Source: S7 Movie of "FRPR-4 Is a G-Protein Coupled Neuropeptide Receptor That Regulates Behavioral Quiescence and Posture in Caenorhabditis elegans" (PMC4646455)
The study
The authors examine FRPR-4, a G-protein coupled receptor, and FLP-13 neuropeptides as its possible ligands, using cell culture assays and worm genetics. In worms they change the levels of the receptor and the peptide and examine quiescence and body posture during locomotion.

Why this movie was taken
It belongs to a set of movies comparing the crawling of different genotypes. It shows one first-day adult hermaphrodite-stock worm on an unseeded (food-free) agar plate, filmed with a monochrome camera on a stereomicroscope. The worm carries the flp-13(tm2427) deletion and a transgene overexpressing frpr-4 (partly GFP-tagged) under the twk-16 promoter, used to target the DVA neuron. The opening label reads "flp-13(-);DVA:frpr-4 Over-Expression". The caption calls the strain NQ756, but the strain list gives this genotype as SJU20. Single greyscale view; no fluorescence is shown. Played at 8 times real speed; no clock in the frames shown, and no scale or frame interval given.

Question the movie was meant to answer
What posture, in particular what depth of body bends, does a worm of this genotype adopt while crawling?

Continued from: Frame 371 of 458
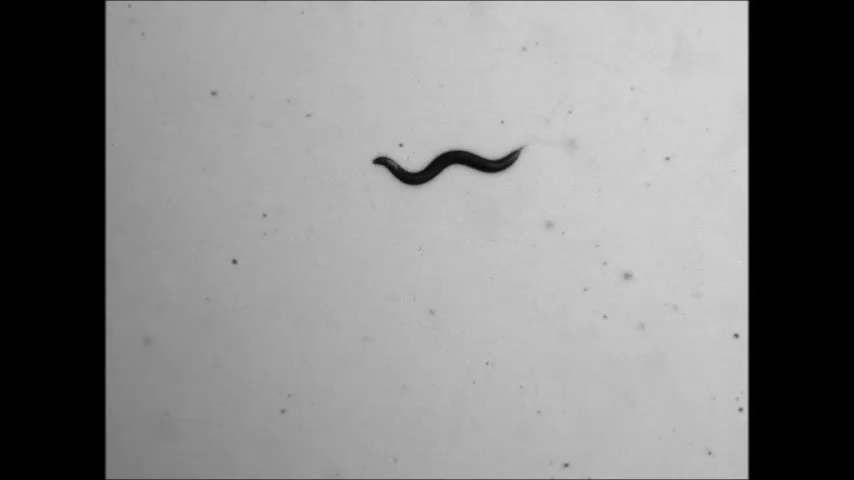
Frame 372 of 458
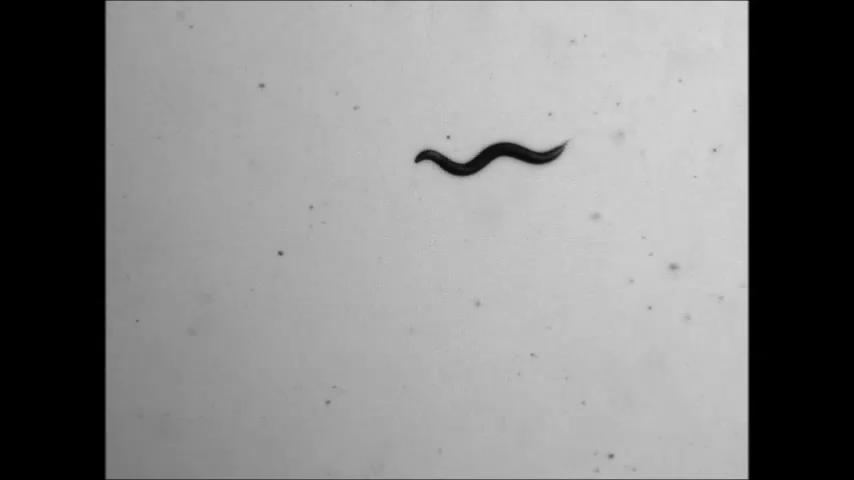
The worm's head motor circuit strengthens the swing it had just begun, seeding the next half-wave while the trunk slides forward. The head tip, only slightly turned down from the line of the neck before, now curls clearly to the side opposite the first trunk bend. Muscle on the head's newly concave side is probably shortening as the opposite side relaxes.

Measured against agar specks, the head tip moves by about 5% of body length, and trunk and tail advance by about 3 to 4%, close to the usual pace. Most of the apparent displacement is the plate moving under the camera. The trunk bends themselves shift little, so grip remains good.

The new head bend is rounded and less steep than the near-right-angle swings during turns, which fits the fading steering bias. Trunk bends keep their moderate depth, so this step adds little evidence about whether excess FRPR-4 acts without FLP-13.

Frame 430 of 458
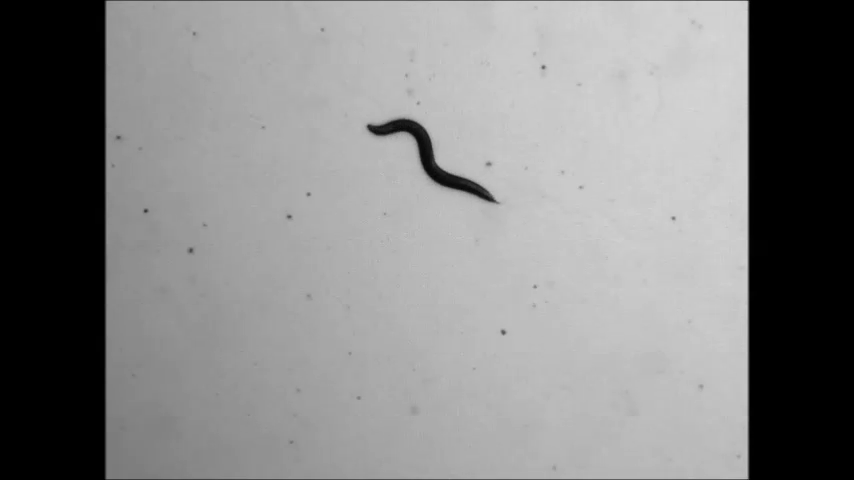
The worm crawls on without reversing, but its rhythm briefly falters. Its head and tail each advance nearly two end-to-end lengths against the agar specks, in about four undulations. Early on the pace is a little slow, and the head bends twice to the same side before crossing over, stretching that cycle. A few frames later the trunk almost stops for about two frames, then resumes and soon regains full speed. Forward drive has probably dipped, as in the earlier stop, but more briefly and without losing the trunk wave.

The worm turns by 35 to 40 degrees, to the opposite side from the late head curl of the previous frame and in the same sense as its earlier turns; its heading holds nearly steady around the middle of the stretch. Shortly before the end the head hooks sharply toward the inside of the turn, then swings back. That hook now lies at midbody, almost unmoved on the agar, and the head's return forms a near-right-angle bend just behind the neck.

The front trunk is consequently as steeply bent as in earlier turns, while the rear is nearly straight and nothing coils. Such local flexion fits steering better than a general rise in bend gain from excess FRPR-4 without FLP-13, but control worms would be needed to tell.

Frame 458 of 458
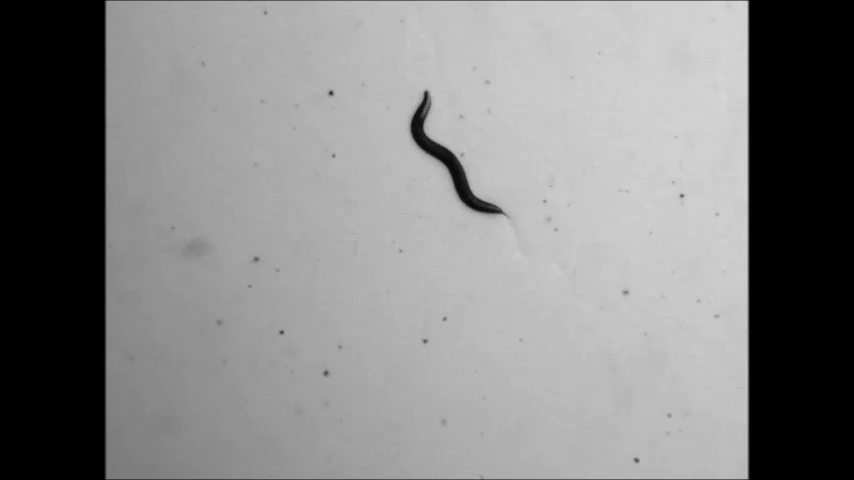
The worm ends the movie crawling forward and still turning the same way. Its head swings through about two and a half more cycles without pause or reversal. Against the agar specks, head and tail each advance about 1.2 end-to-end lengths, keeping the earlier half-length per cycle, and the heading turns by another 25 to 30 degrees.

Right after the large head swings noted before, the head bends sharply into the turn. This near-right-angle bend reaches the rear with only a small backward shift on the agar, opening as it goes. The trunk then carries regular, moderate bends until a final inward head swing, probably reflecting biased head motor output.

Throughout the movie, every cycle is deepest in the head and neck, slightly more so toward the inside of the turn, and relaxes backward, with no coiling seen. The trunk is no more bent than that of the wild-type worm in the companion movie, whereas the worm with the same DVA overexpression but intact flp-13 folds deeply. Excess FRPR-4 without FLP-13 therefore produces no lasting deep-bend posture here. This is consistent with FLP-13 dependence, but one worm per genotype, without visible transgene expression, cannot establish it.

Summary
The worm crawls by starting alternating bends at its head and passing them backward through body-wall muscle. In C. elegans generally, motor neurons and stretch feedback carry this wave, and DVA adjusts its depth. Here the bends stay almost fixed on the agar and the body slides through them, gaining a little under half its end-to-end length per undulation. No real-time clock is shown, so times are frame numbers; one undulation takes about 12 to 13 frames.

- Frames 1–76: a slow, nearly straight posture gives way to regular forward cycles.
- Frames 76–269: crawling continues along a steady one-way arc, with head swings biased toward its inside.
- Frames 269–288: the trunk stops for about three frames (277–279) while the head keeps swinging, then creeps before regaining speed.
- Frames 288–371: after one more brief hesitation, head and trunk stay coupled, regular cycles return and the arc resumes.
- Frames 371–458: the rhythm falters once (about 380–395), then the worm speeds up and turns further, ending with moderate trunk bends.

In total it travels roughly 17 end-to-end lengths (about 15 body lengths), with no reversal or coil seen.

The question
The movie answers the posture question clearly for this one worm. It adopts an open, sinuous wave of moderate depth, with about one and a half undulations along the body (frames 211, 371 and 458). Near-right-angle bends occur in the head, neck and front trunk (frames 210, 341 and 430) and open as they move backward. The head-to-tail distance averages about 91% of body length. In the companion movies it is about 87% in wild type, but only about 56% in DVA overexpressors with intact flp-13, even with many looped frames left out. This worm's trunk is thus at least as straight as wild type.

The movie only partly addresses the mechanism. FLP-13 peptides activate FRPR-4 in cell culture (PMC5241116), and wild-type-like bends without flp-13 fit a requirement for the peptide. Weak transgene expression could look the same, but that is less likely because a worm of the same genotype with flp-13 restored in ALA again bends deeply (head-to-tail distance about 61% of body length). Each genotype is one worm, so measurements in several worms, with transgene expression checked, are still needed.

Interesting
1. The worm curves persistently one way. Its heading turns through about 450 degrees, roughly 1 degree per frame, tracing a loop about four body lengths across; only around the stop at frame 277 does it swing slightly back. Inward head bends are usually deeper than outward ones. This could reflect a dorsoventral bias in head motor output, or plate tilt or a chemical gradient. I am sure of the curve but not its cause. Testing: score dorsal or ventral side by vulva position in many worms and controls, and rotate the plates.

2. Head and trunk briefly uncouple without a reversal (frames 276–288). One head curl dies out at the front of the trunk while the trunk stands still. Forward drive may lapse while head circuits continue. I am confident of the stop; a shorter stall at frames 393–395 shows that it is not unique. Testing: count pauses and reversals across genotypes, and image calcium in AVB, AVA and head motor neurons.

3. Bends open as they travel backward, in every cycle. Curvature near the tail is little more than half that near the head, on both sides, so this is not special to steering. The wild-type worm shows a similar but milder decline. Proprioceptive coupling or body mechanics may set it. I am confident of the decline, but not that the steeper slope belongs to the genotype. Testing: map curvature along the body in wild type, DVA-ablated and nlp-12 mutant worms.

